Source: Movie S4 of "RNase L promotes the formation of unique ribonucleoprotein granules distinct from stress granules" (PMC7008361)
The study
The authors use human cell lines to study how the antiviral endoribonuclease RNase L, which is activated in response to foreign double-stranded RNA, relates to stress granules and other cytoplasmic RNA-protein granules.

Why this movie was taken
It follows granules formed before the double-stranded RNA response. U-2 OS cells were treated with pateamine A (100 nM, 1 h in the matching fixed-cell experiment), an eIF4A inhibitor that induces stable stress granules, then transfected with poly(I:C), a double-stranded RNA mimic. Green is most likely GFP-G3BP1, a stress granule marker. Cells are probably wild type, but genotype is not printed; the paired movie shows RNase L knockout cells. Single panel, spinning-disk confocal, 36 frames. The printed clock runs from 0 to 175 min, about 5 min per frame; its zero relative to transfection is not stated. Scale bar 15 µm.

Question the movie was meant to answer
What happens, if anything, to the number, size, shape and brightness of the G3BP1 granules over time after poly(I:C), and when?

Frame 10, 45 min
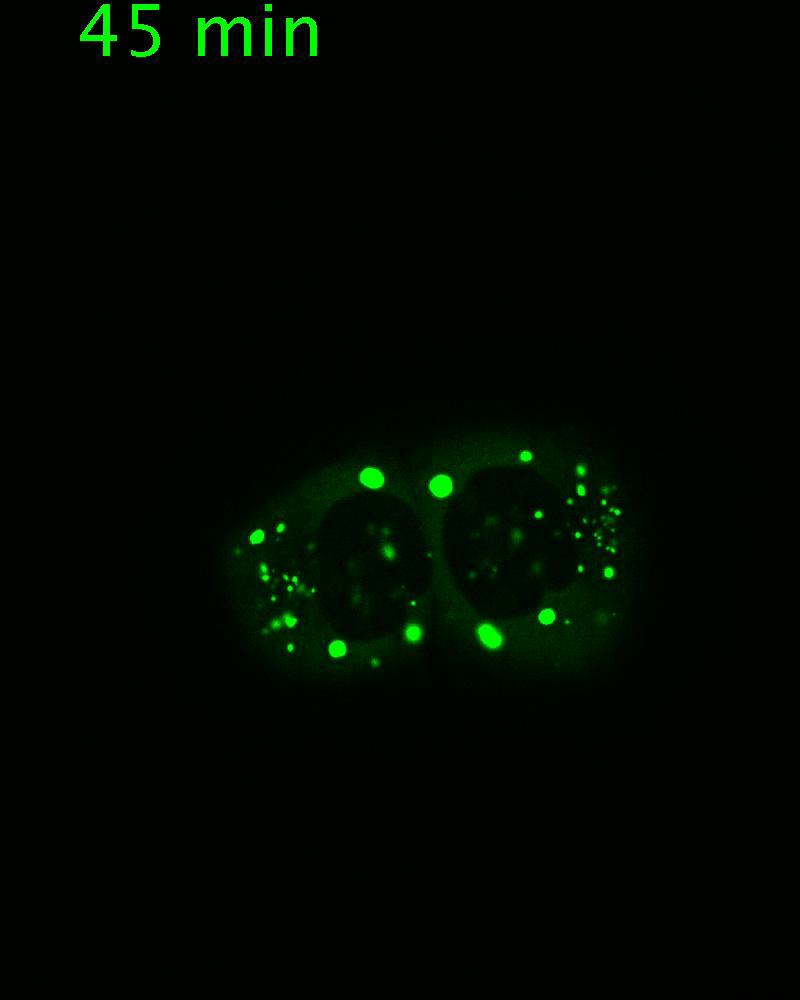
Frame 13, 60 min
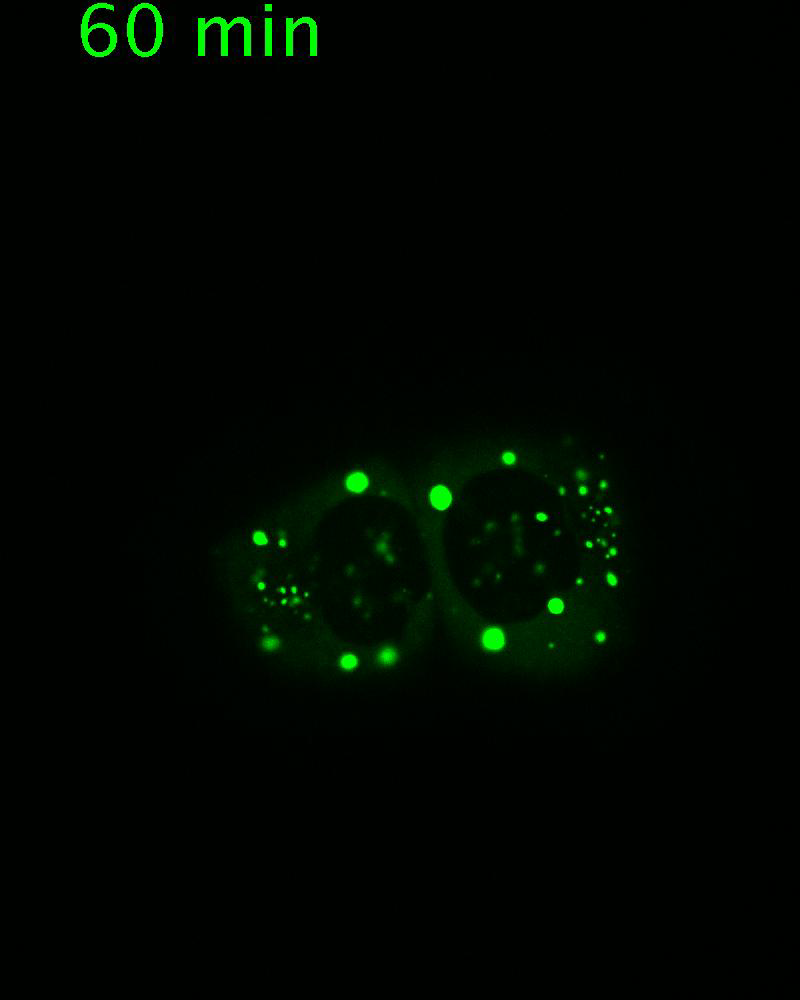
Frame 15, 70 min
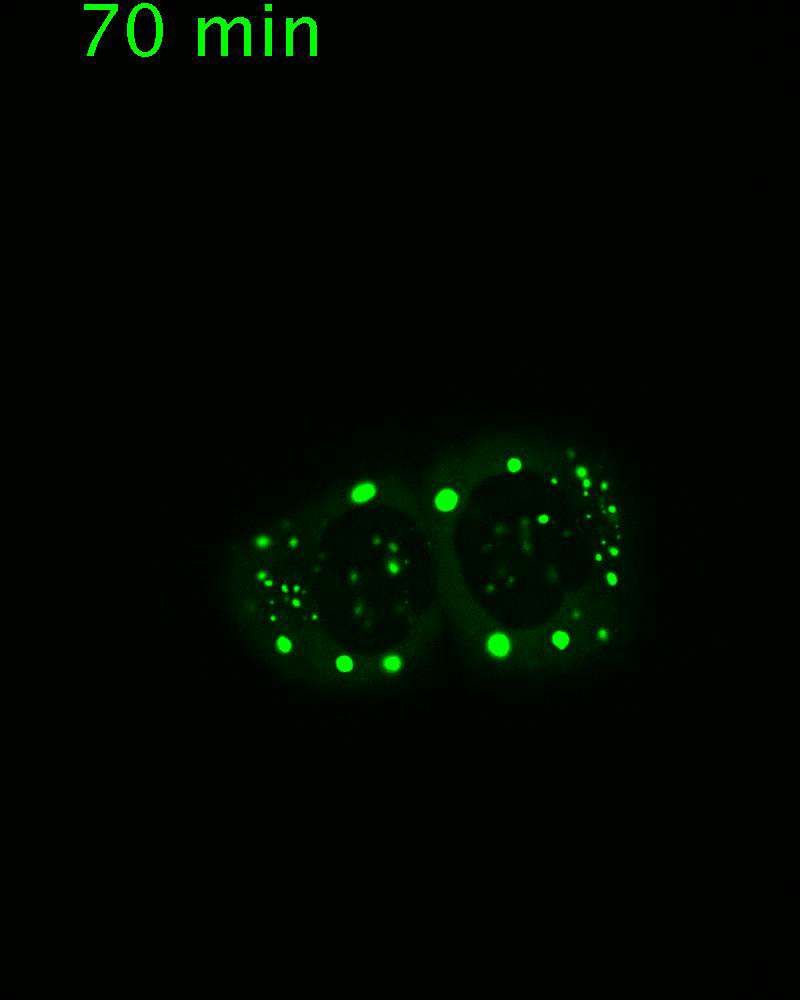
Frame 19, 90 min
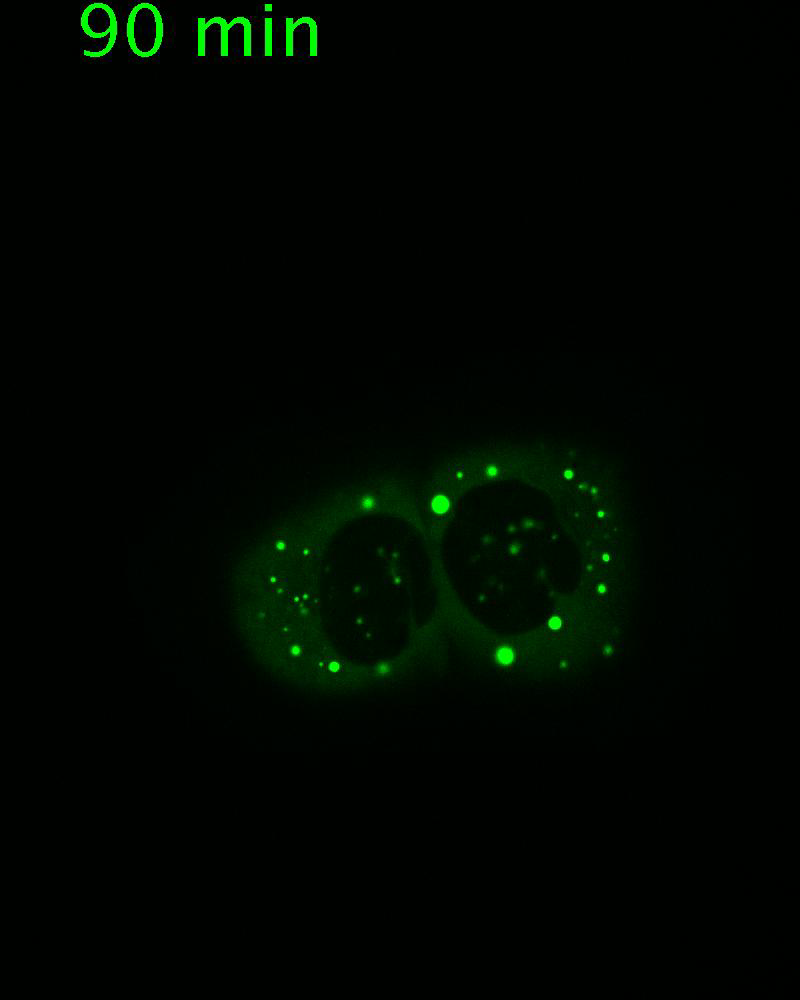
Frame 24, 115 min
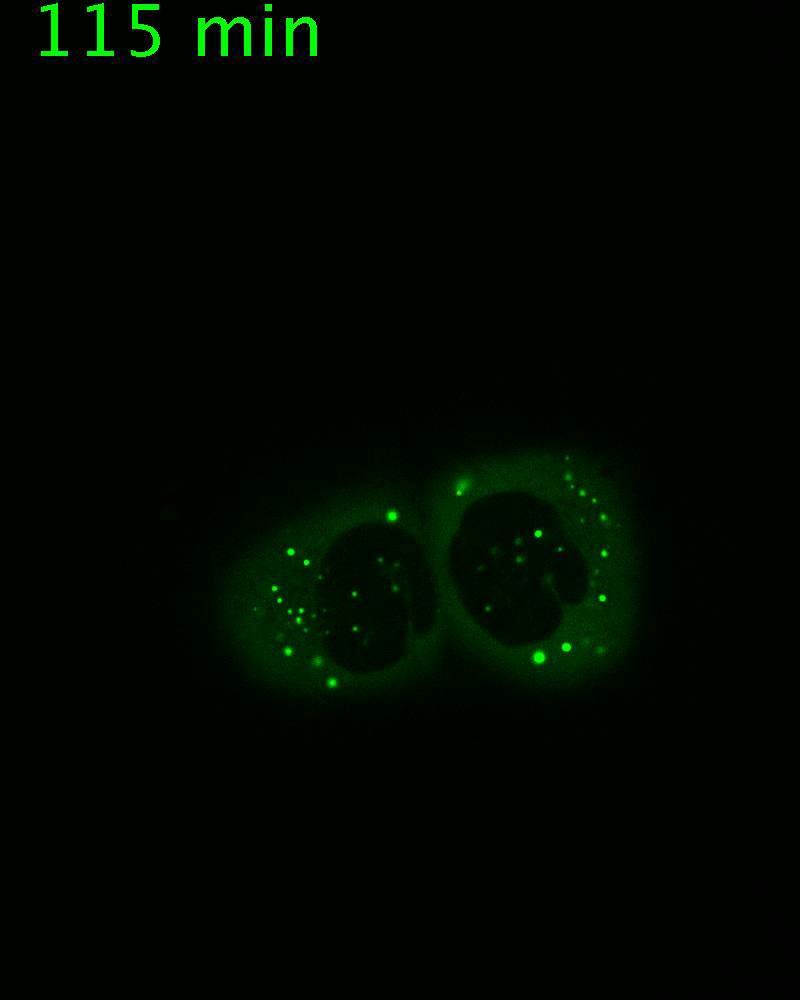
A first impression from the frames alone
Long-lived G3BP1 granules dissolve late and cell-wide, with release of soluble G3BP1. Frames: large granules stay bright and fuse for about 70 min. Within one or two frames, granules all around each nucleus then begin to shrink, from 75 min in the left cell and 80 min in the right, and the dispersed G3BP1 signal rises. They shrink mostly as round bodies, without fragmenting. Established: pateamine A blocks eIF4A durably, so resumed translation is an unlikely cause, and RNase L cleaves RNA widely. Inference: a delayed, cell-wide loss of bridging mRNA dissolves a condensate that was still fluid. Preformed stress granules would then depend on continuous RNA integrity, not only on protein contacts.

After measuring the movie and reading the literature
Stress granules shrink when RNase L destroys RNA
In two neighbouring cells, large protein-RNA granules stay for over an hour and then shrink within about half an hour to small remnants while granule protein in the cytoplasm rises, an effect the paper already reports and attributes to the enzyme RNase L.

What this movie cannot show comes first: it has no RNA channel, no printed genotype and no second example. It holds two cells.

Pateamine A blocks translation initiation and drives mRNA and G3BP1 into stress granules. In both cells (2 of 2) these granules hold their signal for about 70 minutes, then lose most of it: the left falls from 349k at 70 min to 93k at 100, the right from 439k at 75 to 99k at 115. Half-loss comes about ten minutes apart. Seven of seven usable sectors around the nuclei lose signal. In the left cell three of three begin at 75 min; in the right, three of four begin at 85-90 but one at 70. The first reader's near-instant, all-round onset therefore fits the left cell better than the right.

'Dissolve' is too strong. Object number falls only from 52 to 44 between 70 and 120 min, while the upper size range shrinks about threefold in area, without a burst of fragments. Small bodies remain to the end.

Dispersed G3BP1 rises as granules shrink, from 24 to 36 and 27 to 37. That fits release, but with cautions. The cytoplasm had dimmed by a similar amount in the first hour, the right cell's outline grows during shrinkage, and the large granules are display-saturated. Shape change may contribute, and no mass balance is possible.

The matched movie, inferred to be the RNase L knockout, keeps 1.10 and 1.15 of its starting granule signal, against 0.23 here, and none of its four regions falls below 0.83. One control movie is consistent with RNase L dependence but does not prove it.

The paper supplies the rest. Figure 3 shows that AHNAK and NORAD RNA almost vanish in wild-type cells after poly(I:C), while mock-treated wild-type cells keep their granules, which argues against pateamine A wearing off. AHNAK also drops by about half in the knockout, whose granules remain; a simple proportional link between RNA amount and granule size is thus unproven. That RNA loss is the proximate cause remains inference.

The source states the event outright: rapid reduction in wild-type but not knockout cells, incomplete disassembly to RLB size, and mRNA degradation as the proposed cause. PMC9058542 later generalises the need for RNA in granule integrity, and PMC11234502 repeats the result. What I did not see in print is timing per cell and the soluble rise. From two cells, that is a small addition. The finding is right, slightly overstated, and already reported.

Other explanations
1. Pateamine A wears off or translation resumes: against, mock-treated WT keep granules at 4 h (Fig. 3) and the control movie keeps them. About 2%.
2. Bleaching, focus or plane change: for, early 20% signal loss and outline changes; against, cytoplasm brightens as granules fade in all usable sectors. About 2% as sole cause; plausible as a contributor to the soluble rise. The spot-width focus test was too noisy to decide.
3. Cell injury or dsRNA signalling without RNase L: against, 1 control movie and Fig. 3. About 2%.
4. RNase L acts through a protein change rather than RNA loss: untested here; fixed-cell RNA loss and PMC9058542 favour RNA. About 8%.

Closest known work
Nearest: PMC7008361 (source, opened): same movie, event and cause. Left over: only per-cell timing and the soluble rise.
PMC9058542 (passages opened): RNA needed for integrity of RNP granules; cites the preformed-SG result and RLB remnants. Covers the reader's inference; no such time course seen in passages read.
PMC11234502 (passages opened): review stating RNase L disassembles preformed SGs.
PMC7307175 (not opened; abstract opening from search): RNase L cleavage products promote antiviral SGs, a contrasting setting.

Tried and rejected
First control measurement returned no output; redone in a check. Individual-granule onset fits (50-115 min) swapped identities and are not used for timing; replaced by sectors, which narrowed the synchrony claim. Spot-width focus test was noise-dominated and I withdraw 'foci stay sharp' as evidence. Control top-group largest-six area fell to about 0.6 although its granule signal did not; its cells lie at the frame edge, and I have not shown why. Other opened movies do not test this condition. A repeat, an RNA signal and catalytic-dead rescue cannot be run.

